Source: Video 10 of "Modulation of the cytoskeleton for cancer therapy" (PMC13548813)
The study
The author develops computer vision software to measure cytoskeletal dynamics, including microtubule flux in the mitotic spindle, and applies such measurements to drug response in cancer cells.

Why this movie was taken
It illustrates a processing step for fluorescent speckle microscopy, in which few subunits are labelled, so small clusters of fluorophores appear as speckles marking polymer movement. It is not raw fluorescence: images were filtered (difference of Gaussians), background was removed, and speckle images were added up recursively, with older signal fading. One greyscale panel, 58 frames; bright spots are filtered speckle signal. The object is probably a mitotic spindle with labelled tubulin, but the paper does not say so for this file. Cell or extract type, treatment, frame interval and scale are not stated; there is no clock or scale bar.

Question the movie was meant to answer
When filtered speckle signal is accumulated over time, what patterns appear, and do they carry information about local speckle motion?

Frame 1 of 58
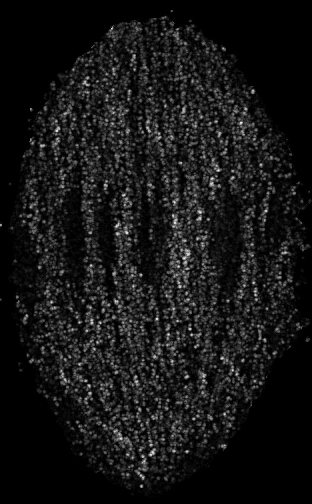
This is probably a metaphase spindle, a bipolar array of microtubules built to hold and then separate chromosomes. Lengthwise rows of speckles run between two tapering ends, the likely poles, and converge most clearly toward the lower one. Around the equator the rows gather into thick bundles separated by elongated, speckle-poor gaps. Chromosomes probably keep in-focus microtubules out of these sites, though no DNA marker confirms it. In the unfiltered recording of this same spindle (Supplementary Video 7) fluorescence over the gaps is at most about a tenth lower than over the bundles, so microtubules probably also pass above or below them.

Each speckle is a chance cluster of labelled subunits, presumably tubulin, locked into a polymer lattice, so it travels when its microtubule slides and vanishes when that stretch depolymerises. In other spindles, kinesin-5 slides antiparallel microtubules apart near the equator while subunits are lost toward the poles (reviewed in PMC1716758). This produces poleward flux, and because microtubules of both polarities overlap, neighbouring speckles can move in opposite directions. New microtubules replace those lost, so the spindle can keep its shape while its material turns over.

The first frame already carries history: it matches about ten consecutive speckle images, with the brightest recent value at each place kept and slowly faded. Some axial rows may therefore already be successive positions of one speckle. A single frame shows how the microtubules are aligned but not which way they move, and brightness here is filtered local contrast, which cannot be read directly as microtubule density.

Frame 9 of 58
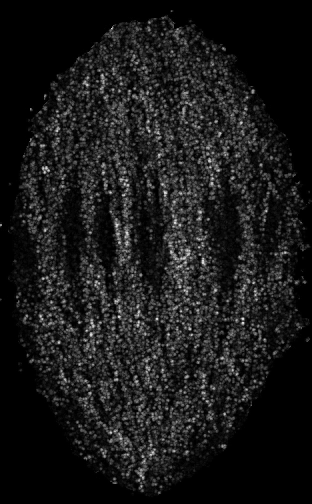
The spindle's two halves carry their microtubules in opposite directions, each toward its own pole. From frame to frame the newly added speckles lie about 0.6% of the pole-to-pole length farther toward the nearer pole, and the unsummed recording of this spindle (Supplementary Video 7) gives the same directions. Around the equator both directions occur together, as expected where antiparallel microtubules overlap. This is poleward flux; nothing here reports which motor drives it. The whole spindle, or the image of it, also rocks along its axis between frames, so a single speckle can seem to pause or step back.

In one equatorial bundle bordering a gap, separate dots give way to narrow streaks along the bundle axis. Speckles there travel mainly toward the lower pole, with fewer going the other way, so the streaks are largely trails. In the neighbouring thick bundle the bright cluster instead becomes a patchy, curved arrangement, where crossing tracks probably overprint one another.

The equatorial gaps stay put, which fits stable obstacles such as chromosomes, although labelled DNA would be needed to settle it. The outline also holds, but it is a fixed crop and says little about spindle shape. Rows toward the upper end look less distinct because summed history fills the spaces, not because microtubules have grown.

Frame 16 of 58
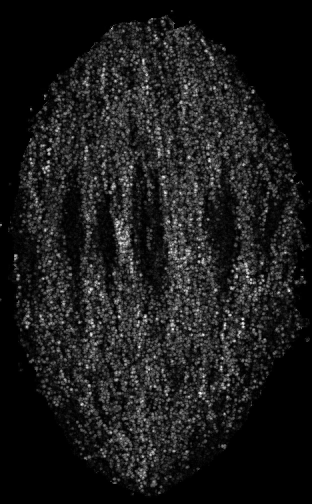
The microtubules keep fluxing poleward in both halves, and one speckle now writes a clear trail. Just poleward of the bright equatorial bundle, one or two dots lengthen into a beaded row toward the lower pole. In the unsummed recording (Supplementary Video 7) a single bright speckle steps along exactly this path from about frame 10 to frame 16, so the beads are its earlier positions, kept and slowly faded. A row like this is therefore a record of movement, although its beads cannot be counted as separate speckles and nothing in the still row marks which end came first.

The narrow streaks I noted in that bundle have merged into a compact, patchy cluster. Speckles continue to pass through it, mostly toward the lower pole with some in the opposite direction, and their tracks overprint. The cluster's stillness is thus a property of the summed signal, and does not mean that its microtubules have stopped.

The central gap now reaches farther toward the upper pole than at frame 9, with a thin row of speckles inside it. The bundles around it have probably shifted or partly turned over, though a change of focus is possible.

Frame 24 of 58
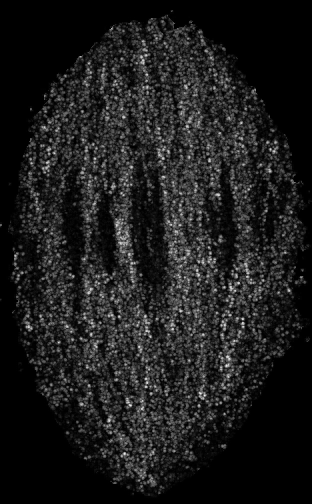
The spindle's microtubules carry subunits toward both poles, and accumulated rows now show it in each half. In the lower half, the beaded row poleward of the bright equatorial bundle persists, while a second row, beside the gap on the opposite flank, extends step by step toward the lower pole. Near the upper end, a bright axial row lengthens toward the upper pole. In the unsummed recording (Supplementary Video 7) travelling speckles lay down both of the newer rows: one moves down the opposite flank, and two follow each other toward the upper pole between about frames 16 and 20. Opposite directions in the two halves are what flux predicts.

One compact cluster in the lower half barely moves, while another appears nearby and creeps poleward. The still cluster is probably lingering signal, because speckles in that half keep travelling toward the lower pole and no separate stationary group stands out; a few slower microtubules cannot be excluded.

The gap on that opposite flank narrows as speckles fill one side, so its boundary is less fixed than I implied. The individual unsummed images also gain speckles there, so polymer has come into the plane, by sideways shift, new assembly or a change of focus. The bright equatorial cluster stays largely in place although speckles travel through it.

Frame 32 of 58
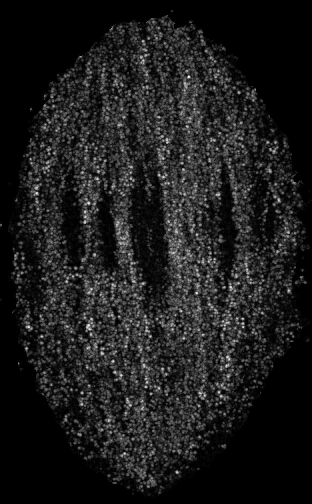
The microtubules keep moving poleward at much the same pace in both halves, although the accumulated picture shows fewer fresh trails. In the lower half, the beads of the central axial row and the two compact clusters nearer the pole stay almost where they were and mostly dim. This is how stored signal behaves: each deposit stays where it was laid and fades by one or two per cent per frame. The newly added speckles still advance toward the lower pole, so these beads are best read as remnants and do not mean that the polymer has stopped.

A compact cluster brightens near the lower half's outer flank. In the unsummed recording (Supplementary Video 7) one bright speckle moves poleward through that site by small steps, so its successive images overlap into a cluster. In the upper half, one row becomes more linear and brightens toward its pole, in keeping with the poleward motion measured there.

The central gap clears as its thin inner row fades, while the lower end of an outer gap fills in. Chromosomes could keep the gaps open while speckles in the bundle just below move steadily toward the lower pole.

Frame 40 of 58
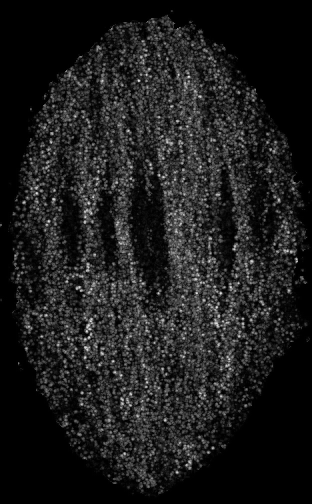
The spindle's microtubules keep fluxing toward both poles, and the clearest new trail is on the lower half's outer flank. There the compact cluster that had been brightening stretches into a short axial row, mostly toward the lower pole. In the unsummed recording (Supplementary Video 7) one speckle advances along this line and a second follows behind it, so the row records at least two speckles travelling the same way along a fibre or bundle. On the opposite flank, poleward of the outer gap, a cluster brightens without leaving a readable direction.

The older central row fades largely where it stood, as stored signal does, while a cluster nearer the pole persists in place. In the upper half, the bright row I described dims and becomes less distinct. This fading does not count against flux, because newly added speckles in that half still move toward the upper pole during this interval.

Speckles also appear at the upper end of the central gap, whose core stays sparse. Microtubules probably rearrange at its edge around a stable obstacle, though a focus change remains possible. The neighbouring gap on the lower-half row's flank begins to fill as well.

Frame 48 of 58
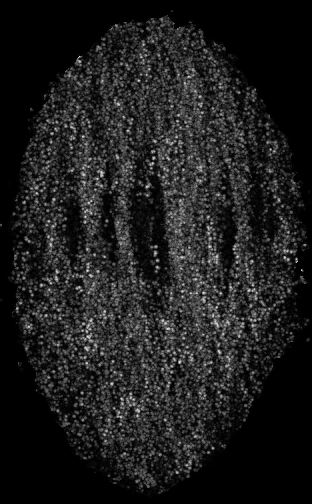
A microtubule or thin bundle in the central gap now carries speckles toward the lower pole, where few neighbours confuse the track. In the gap's lower part a faint speckle brightens, then a short axial row of about five beads forms. The unsummed recording (Supplementary Video 7) shows that two main speckles make this row. They move in tandem with their spacing nearly unchanged, as marks on one sliding lattice would, while rocking of the whole spindle makes them step back once and lay extra beads. The beads therefore do not appear in strict order. Growth of new polymer alone would not displace existing marks, but the fibre may have come into focus from another level.

At the gap's opposite end, speckles brighten into a row as well. One of them travels toward the upper pole from about frame 42, so the two ends of the gap carry polymer in opposite directions, as the two halves do. The gap is a region with few in-focus microtubules rather than an empty one.

Elsewhere flux continues, and the older beaded row in the lower half dims mostly in place, as remnant signal would. The two gaps on one flank begin to fill with new speckles, so polymer is entering the plane at sites that had been sparse.

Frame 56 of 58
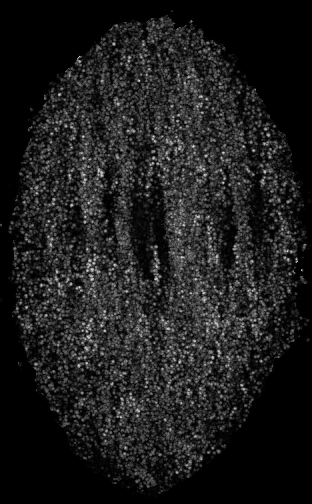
The sparse fibre in the central gap keeps sliding toward the lower pole. Its row lengthens at the poleward end early in this interval, then mostly thickens and brightens. The apparent stall comes from the whole spindle, or its image, shifting back toward the upper pole around frames 50 to 53: the fibre's speckles then revisit earlier places and overprint them. In the unsummed recording (Supplementary Video 7) they advance again afterwards and reach the gap's poleward end by about frame 55. Over this passage they cover roughly 60% of the distance covered by most lower-half speckles, so this fibre probably slides more slowly than its surroundings.

At the gap's opposite end, the innermost speckles fade while those nearer the upper pole remain. Speckles there move toward the upper pole, so the shift of signal reflects transport as well as fading.

In the neighbouring equatorial bundle, a compact cluster brightens near the lower ends of two gaps, and the outer gap partly fills. The cluster leaves no clear trail in the sum, but a bright speckle passes through it toward the lower pole, and the same rocking piles its positions together. The filling gaps also gain speckles in single images, so in-focus polymer has arrived there. The central gap's core stays sparse.

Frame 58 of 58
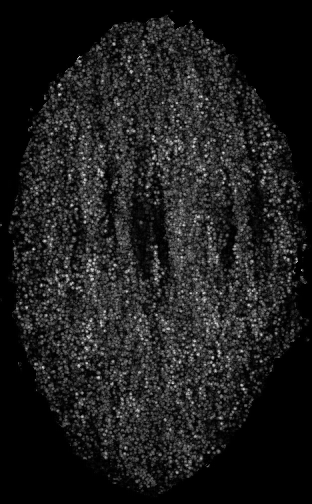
The spindle still moves its microtubules poleward over these last two steps, although its overall organisation does not visibly change. Newly added speckles again lie farther toward the upper pole in the upper half and toward the lower pole in the lower half, by close to 1% of the spindle's length per step. The row on the sparse fibre in the central gap stays where it was and dims slightly. Most of it is now stored signal, while just beside it a new bright speckle steps toward the lower pole. The neighbouring bundle's clusters also stay in place as remnants, and the gap's core remains sparse.

Across the movie, each half carries its speckles poleward at about 0.7% of the pole-to-pole length per frame. Sustained over all 58 frames, this would move polymer nearly 40% of the spindle's length, most of a half-spindle, yet the equatorial bundles do not empty. New polymer must therefore be supplied there and lost or moved on toward the poles, as a steady spindle with flux requires. Short rows record this motion well where speckles are sparse. In dense bundles overlapping tracks and slow fading hide direction, and without a known frame interval the speed cannot be given in micrometres per minute.

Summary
A metaphase spindle, as this probably is, keeps its arrangement while its microtubules flux toward both poles. Newly added speckles move toward the upper pole in the upper half and the lower pole in the lower half throughout the movie, by about 0.7% of the pole-to-pole length per frame. The unsummed recording of the same spindle (Supplementary Video 7) confirms this. Both directions mix in roughly the middle fifth, as expected for antiparallel overlap. In other spindles kinesin-5 drives such sliding (reviewed in PMC1716758); nothing here tests the motor. Lengthwise bundles surround speckle-poor equatorial gaps from frame 1. Single speckles lay down beaded rows poleward of an equatorial bundle (by frame 16), near the upper pole (frames 16–20) and on the lower half's outer flank (frames 32–40). These later dim in place as stored signal while flux continues. From frame 44 a sparse fibre in the central gap carries two speckles in tandem toward the lower pole, reaching the gap's end by about frame 55. By frame 58 two flanking gaps have largely filled, while the central gap's core stays sparse. The two halves do not separate. The steady outline is a fixed crop, so it does not show constant shape.

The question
Yes, with limits. Accumulation produces beaded rows and streaks along the spindle axis, plus compact patches. Each image displaces a speckle by about its own width, so a row is often one speckle's successive positions. The rows carry local information on track orientation, and the order in which beads are added gives direction. Newly added signal alone reveals opposite poleward motion in the two halves. A still frame does not: the first one already holds about ten images, and old signal fades only one or two per cent per frame, so remnants look like stalled speckles. Frame-to-frame rocking along the axis piles positions into patches or mimics a pause (frames 50–53). Axial alignment of the pattern is strongest near frame 24 and weakest at frame 58, so longer accumulation does not keep sharpening it. Speed in real units needs the missing scale and frame interval.

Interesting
First, the gaps have different fates. Two gaps on one flank fill after about frame 32, with new speckles in single unsummed images as well, while the central one persists and a sparse zone near the opposite edge deepens. Chromosomes may leave some sites, or bundles may shift sideways. I am confident of the change but not its cause; labelled DNA and focal stacks would separate these from focus drift.

Second, the sparse fibre in the central gap moves at roughly 60% of the pace of most lower-half speckles (frames 44–54). In human spindles kinetochore fibres flux more slowly than the bridging fibres beside them (PMC9364240), so this may be a kinetochore fibre. My confidence is low, because it rests on one pair of speckles; kinetochore and PRC1 markers would test it.

Third, a bright equatorial cluster stays in place in the sum (frames 16–24) although speckles travel through it, mostly toward the lower pole with some opposing. Lingering signal and rocking probably explain its stillness better than balanced sliding. My confidence is moderate. The wider overlap zone is the better test of sliding: two-direction tracking there, with and without kinesin-5 inhibition, would show whether that motor drives it.

